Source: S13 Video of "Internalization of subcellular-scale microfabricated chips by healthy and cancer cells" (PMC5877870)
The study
The authors made micron-scale silicon-based test chips ("tags"), intended as a step towards wireless sensors for single cells. They added them, without lipofection or special surface functionalization, to cultures of three cancer cell lines and of normal human skin fibroblasts, and followed tags and cells by microscopy. The tags contain two aluminium coil layers encased in silicon oxide; they do not transmit a signal. They are about 1.5 µm thick, with four lateral sizes: 12 × 12, 9 × 15, 9 × 18 and 9 × 21 µm.

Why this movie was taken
It belongs to the late observations of the normal fibroblasts (HS895.SK), filmed after 5 days of incubation with tags (about 1 tag per 5 cells at the start). Single-panel time-lapse, bright field, no fluorescent marker; cells kept at 37°C, 5% CO2 in glass-bottomed chambers. The tag size filmed, frame interval, total duration and scale are not given. The first and last frames carry no labels or clock.

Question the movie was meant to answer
After 5 days together, where are the tags relative to the cells, and how do the cells and tags behave over time?

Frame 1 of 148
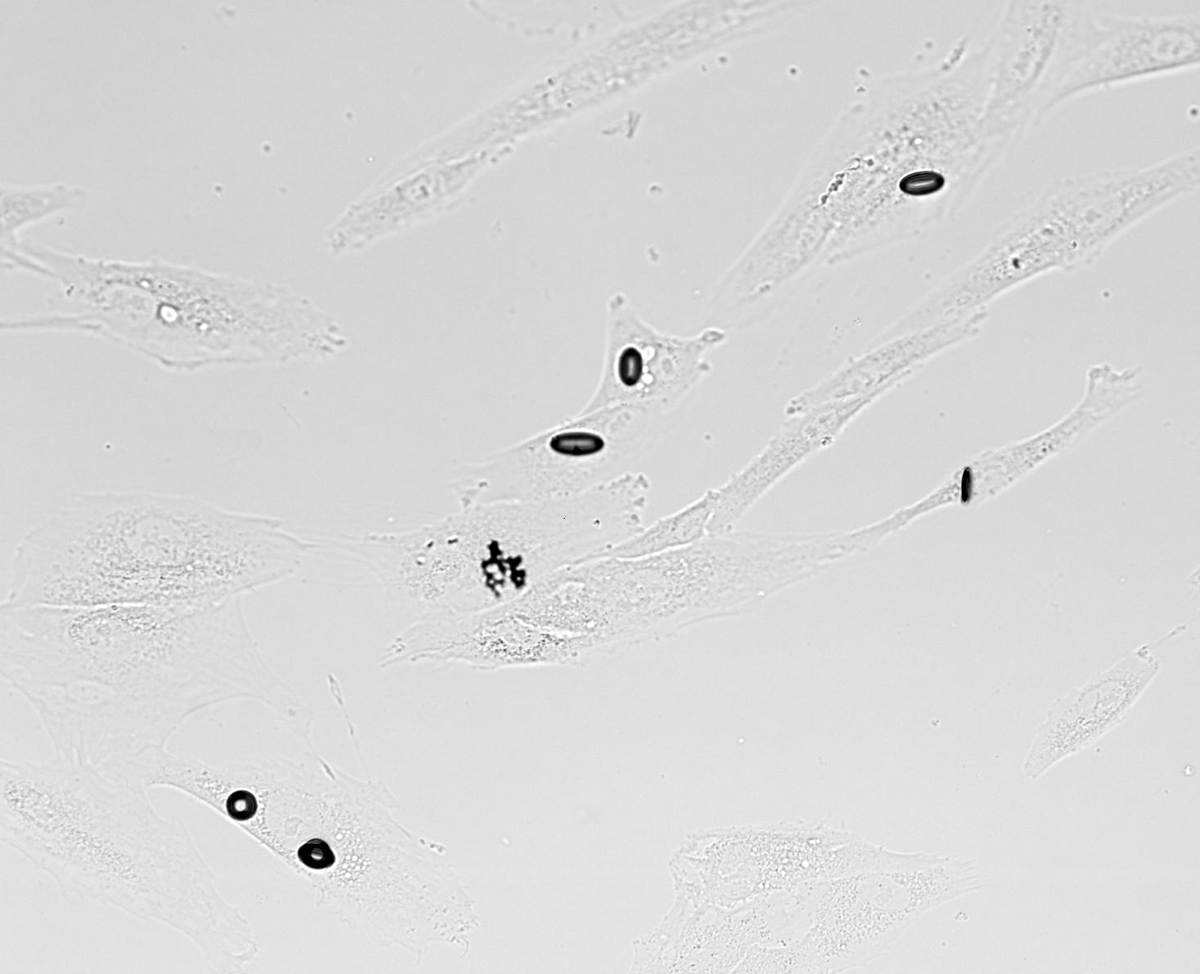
These are normal human skin fibroblasts, flat and elongated migratory cells. Such cells normally crawl by extending an actin-driven lamella, gripping the glass through integrin adhesions, and pulling the rear forward with myosin. Fibroblasts can also engulf particles, although a tag is wider than many of their own processes. The movie asks where these rigid chips sit after 5 days of co-culture, and whether cells carrying them still move and stay healthy.

The cells look viable: they are well spread and mostly spindle-shaped or broadly flattened, with granular cytoplasm around the nuclei and ruffled or tapered ends, and none is rounded up or blebbing. Six dense bodies that are probably tags all lie within cell outlines, none on bare glass. Two share one broad fibroblast, close to its nucleus, and another sits beside clear vacuoles in a small angular cell. One seems to stand on edge across a narrow cell, filling nearly its full width. At least four of the others lie face-on: their length-to-width ratios (about 2.4, 2.0, 1.7 and 1.0) match 9 × 21, 9 × 18, 9 × 15 and 12 × 12 µm chips, with corners rounded by defocus; the sixth, slightly longer than wide, is probably a tilted square chip. Flat cells thus hold most chips parallel to the glass.

The branched dark cluster in the central cell is not tag-shaped; it may be engulfed debris or aggregated material. Bright field cannot separate tags inside cells from tags on top, so shared movement with the cell will be informative, though not decisive.

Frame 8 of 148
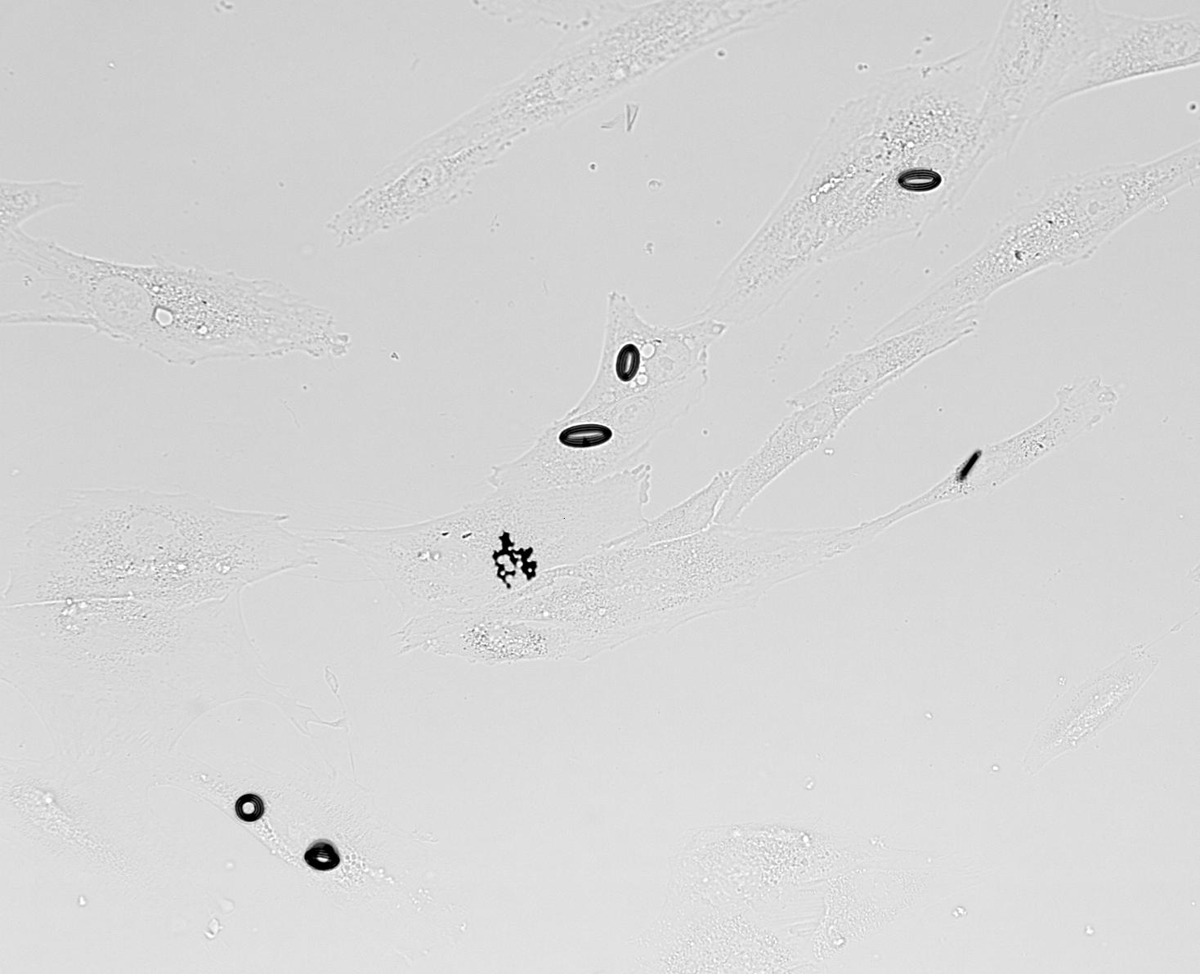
The narrow fibroblast is turning its tag. The plate starts crosswise on edge, swings one way, shows more of its face as it tips, then swings back and ends edge-on, slanted nearer the cell's long axis. It hardly travels, and the cell's far tip draws back slightly. Uneven actomyosin tension and the cell's changing width probably twist a plate nearly as wide as the process. This reversible tumbling supports the earlier reading of a thin plate on edge, but does not show whether it is inside.

Other loads shift more than they turn. The two tags in the broad fibroblast move a short way together, keeping their spacing, as expected if one cytoplasm or cell surface carries both. The tag below the angular cell moves toward it while its host's trailing margin withdraws. In the central cell, the branched cluster shifts largely intact, so it is probably held together.

No tag has been released and no cell rounds up; fading of the lower cells looks like a focus change, not thinning.

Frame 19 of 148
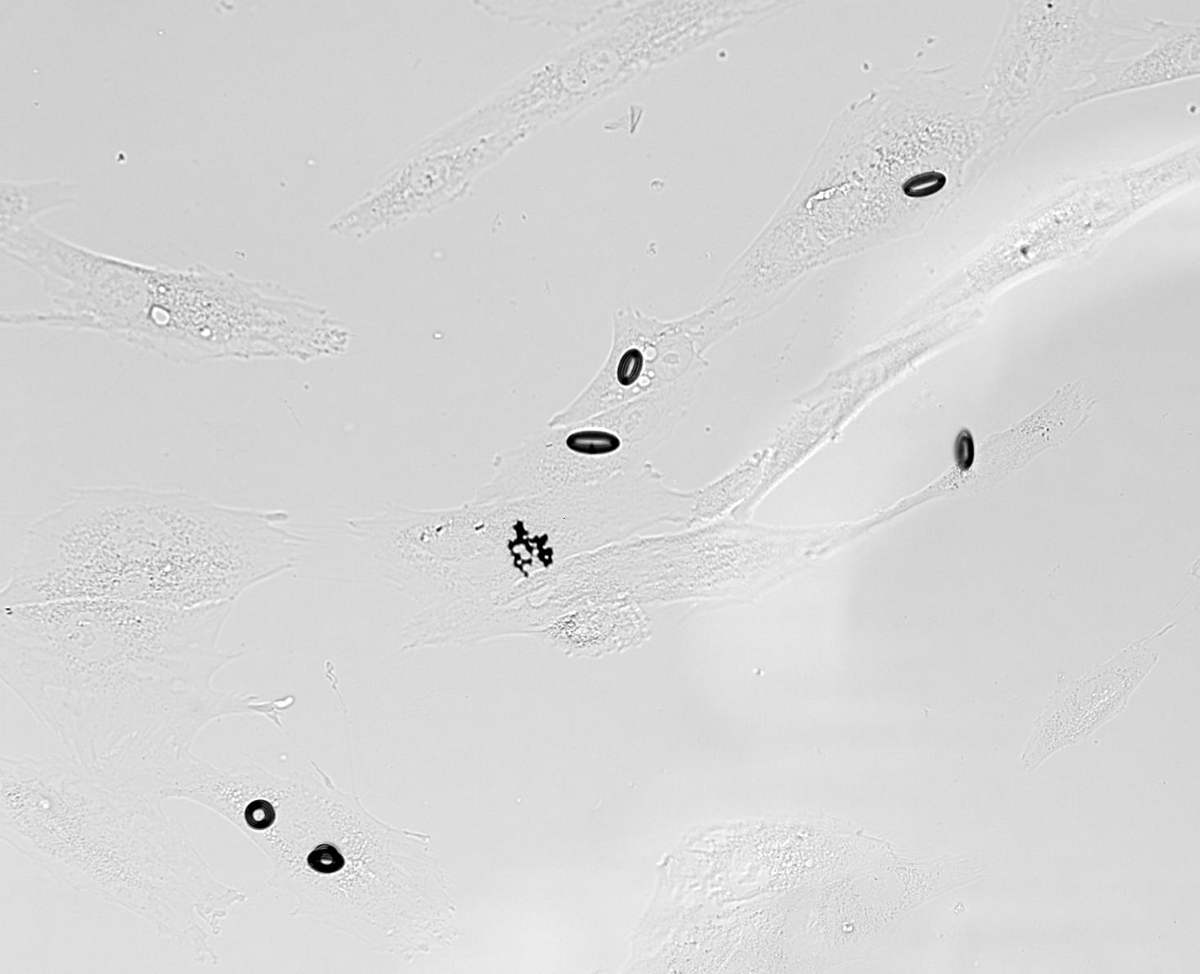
The narrow fibroblast's tag tips abruptly, then turns more gradually. After staying edge-on, it shows its face within a couple of frames, blurred as if lifted, then swings upright and comes to overhang the cell margin, with only its lower end meeting the cell. My earlier picture of a plate filling the process no longer fits: this tag is probably held by one edge on the surface, although a membrane-covered bulge remains possible. Its host's tip curls, spreads again and ends slightly withdrawn.

The small granular cell under the central group pulls in its tail and slides along its neighbour, most clearly after frame 15, ending short and compact. This fits myosin-driven rear retraction. On the left, a broad fibroblast's trailing edge recoils into a bright fold.

Tag and vacuoles in the angular cell stay together, as expected for shared cargo, while the paired tags draw slightly closer, so their spacing is not fixed. The lower cells reappear, confirming that their fading was focus; the sweeping bright arc is optical.

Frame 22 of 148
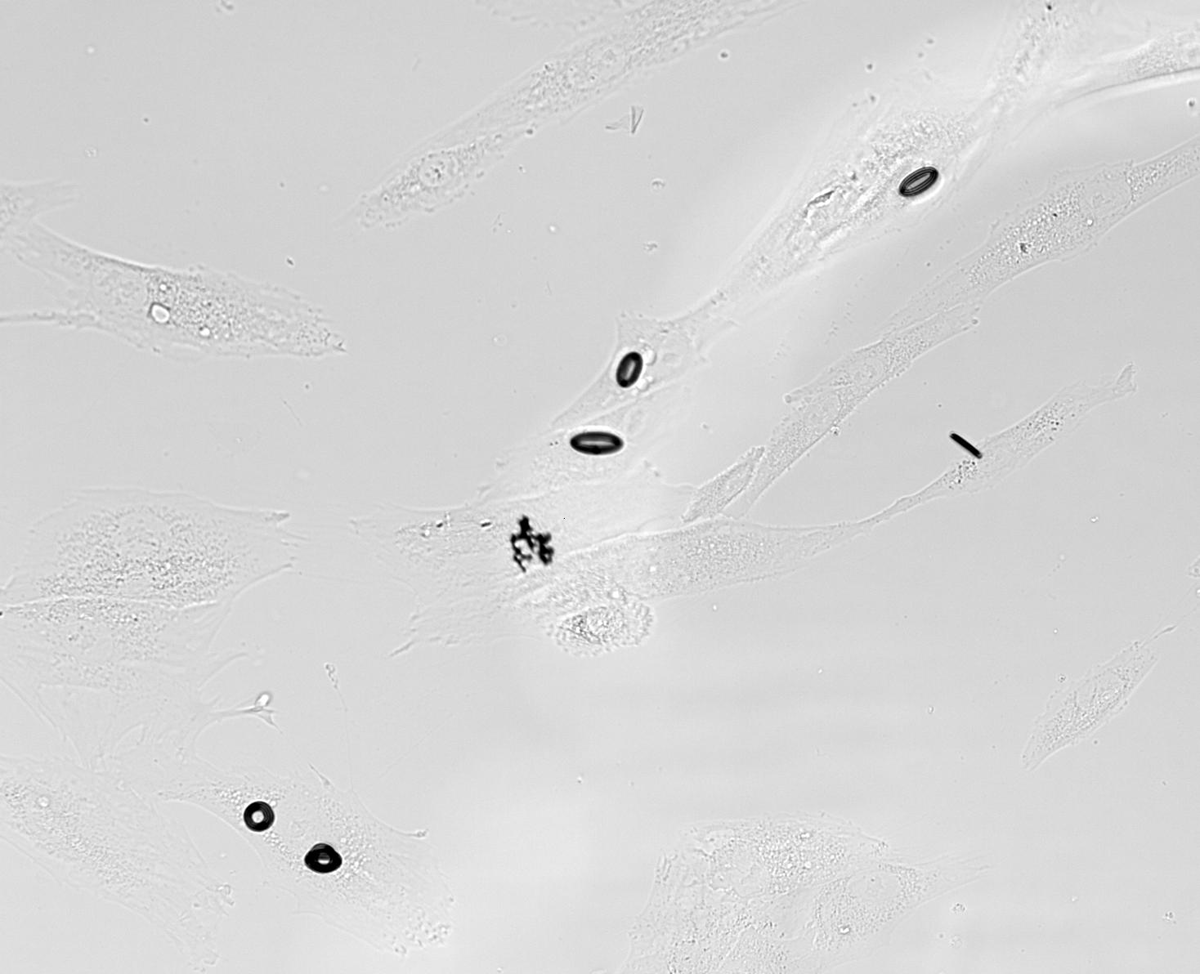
The narrow fibroblast pushes its far tip out again while its tag pivots at the cell's edge. The tip spreads a thin, ruffled margin, then lengthens into a narrow, flared process beyond its former reach, probably by actin-driven protrusion. The earlier withdrawal was therefore a pause or fluctuation, and the load does not stop this cell from extending.

Its tag leans over in the first frame, then swings sharply edge-on in the last. Its inner end stays beside the granular neck while its outer end hangs over bare glass, with no visible membrane sleeve. This strengthens the case for attachment at one edge, although bright field could miss a tightly fitting membrane.

The tag in the large upper fibroblast turns steadily toward its host's long axis while barely travelling, so tags sitting well within cell outlines also rotate. The long fibroblast at the top draws back its lower tip. The paired tags hardly move, and no tag has been released.

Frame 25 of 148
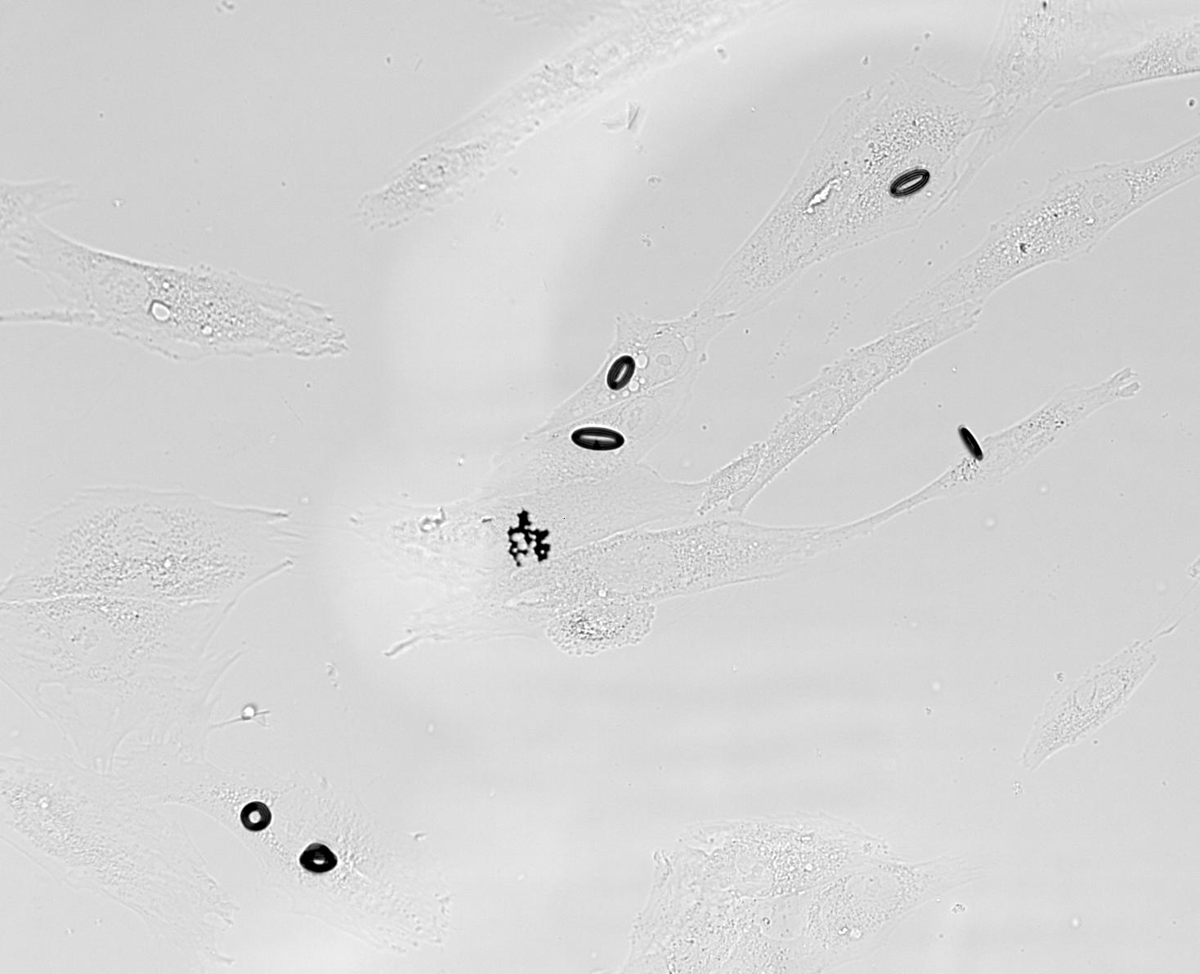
The narrow fibroblast's tag keeps rocking about one end. It first lies flatter while still edge-on, then swings back past its earlier angle and widens as a little of its face tips into view. Its inner end never leaves the granular neck, which again favours an edge hinged to a soft cell surface, pushed by small cortical movements or fluid motion. The host's far tip stays extended and spreads into a small ruffled flare, so its leading edge remains active.

The tag in the angular cell leans over slightly beside its vacuoles. These and the nearby nucleus look sharper only because optical conditions changed, so they are not new. On the left, the broad fibroblast's forked tail shortens to a bead on a thin strand drawn toward the cell, probably late rear detachment.

The paired tags hold their spacing, and the cluster stays whole apart from passing defocus.

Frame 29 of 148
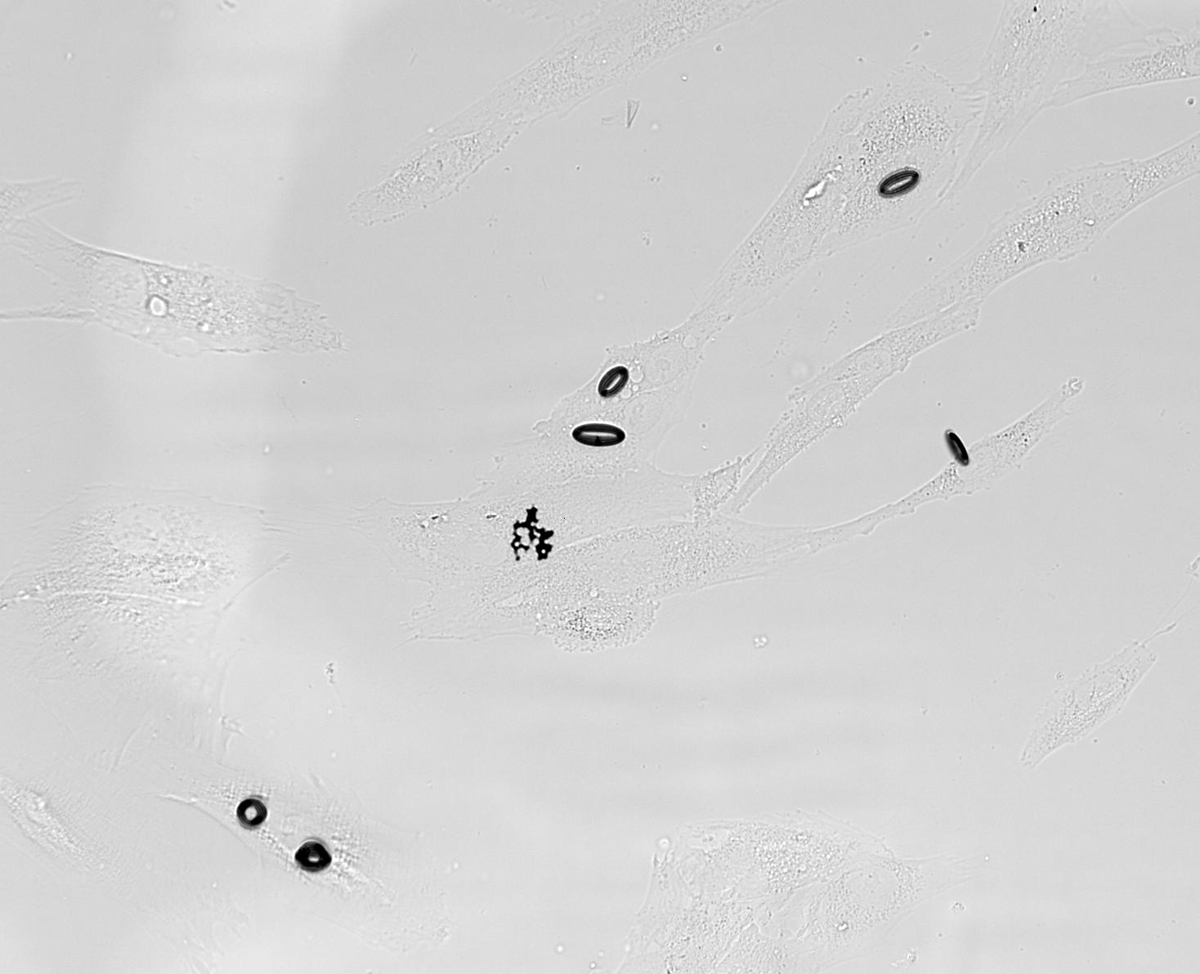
The narrow fibroblast gives up the extension it had just made: its flared tip collapses over about two frames to a narrower end, then pushes partly back and finishes with a small rounded tip short of its former reach. This is probably weak adhesion at the tip yielding to actomyosin tension, then renewed protrusion. During the collapse its tag swings sharply flatter, lifts upright again, and ends slightly rearward, its inner end still at the granular neck. That timing suggests cell contraction drives at least some of the rocking, although fluid motion remains possible, and the attachment holds.

The angular cell's upper corner spike is drawn in while its tag leans further and shifts toward the tag below, with the vacuoles following, so this cargo still moves with its host. The paired tags hold their spacing.

On the left, the beaded strand keeps creeping toward its cell until frame 28; by frame 29 the bright bead is gone and only a small forked remnant remains at the margin, so the tail has probably been resorbed or its bead shed. Faint fibres now appear between the left and central fibroblasts, but the passing optical arc may have hidden them earlier, so new contact is uncertain.

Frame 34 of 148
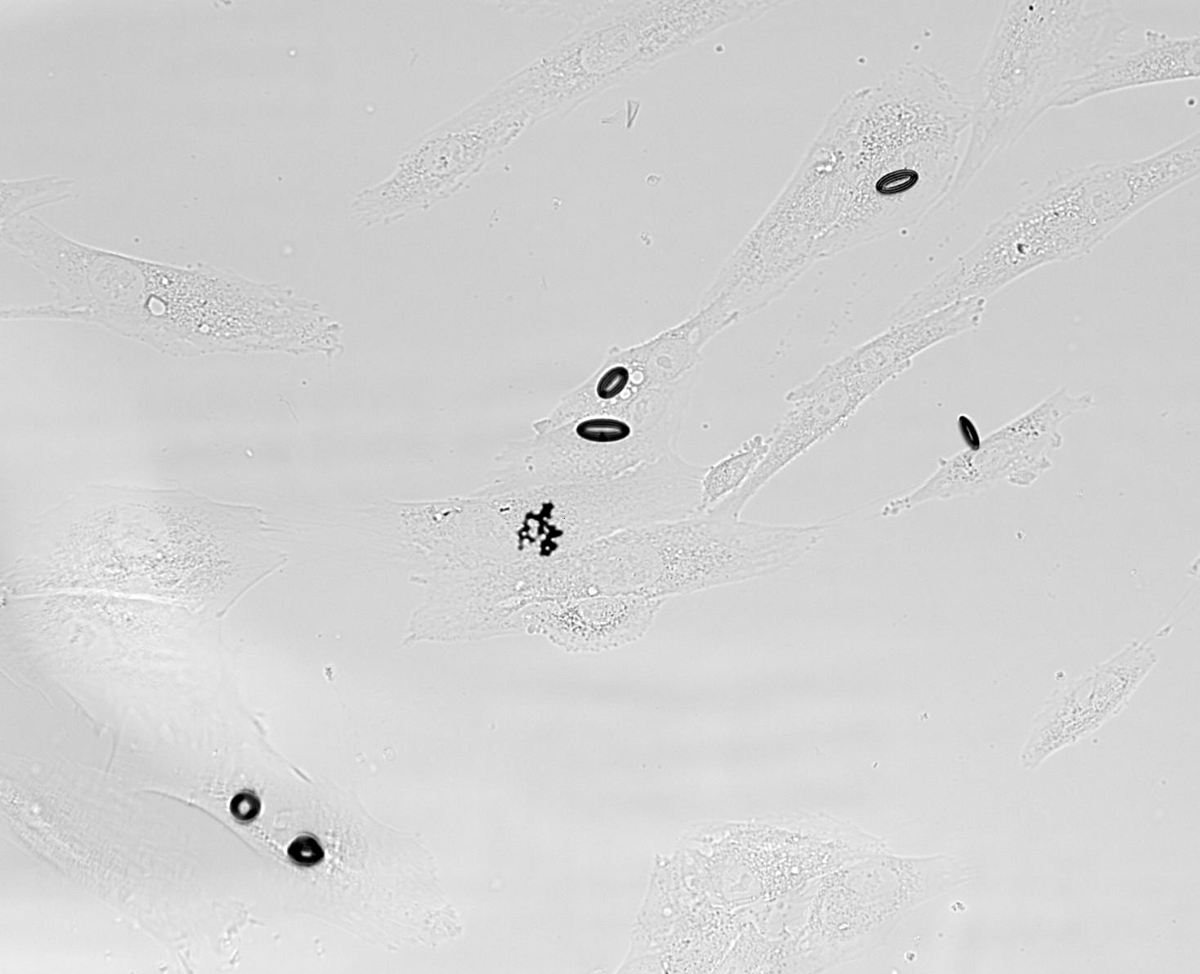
The narrow fibroblast lets go of its long rear process. Between frames 30 and 31 the thin strand joining it to the central fibroblast parts, and the freed end recoils into a short, beaded tail, leaving bare glass and a pointed tip on the central cell. This abrupt recoil fits stored actomyosin tension released when an attachment yields. A faint oval, nucleus-like outline lies beside the tag's inner end in frames 33–34, so the freed piece is probably a whole cell that had been overlapping or touching the central one, not a process pinched off it.

The freed cell stays active, spreading a scalloped, ruffled margin on the side opposite the tag and broadening its far tip. The tag swings flatter from frame 30, is carried forward with its host, then rights itself by frame 34, its inner end still at the cell margin. Attachment thus survives the recoil, strengthening the link between host contraction and rocking.

Elsewhere, the paired tags drift together at nearly constant spacing, and the branched cluster shifts slightly, intact. The left fibroblast's tip ruffles; its nucleus is clearer only because the optical arc moved away.

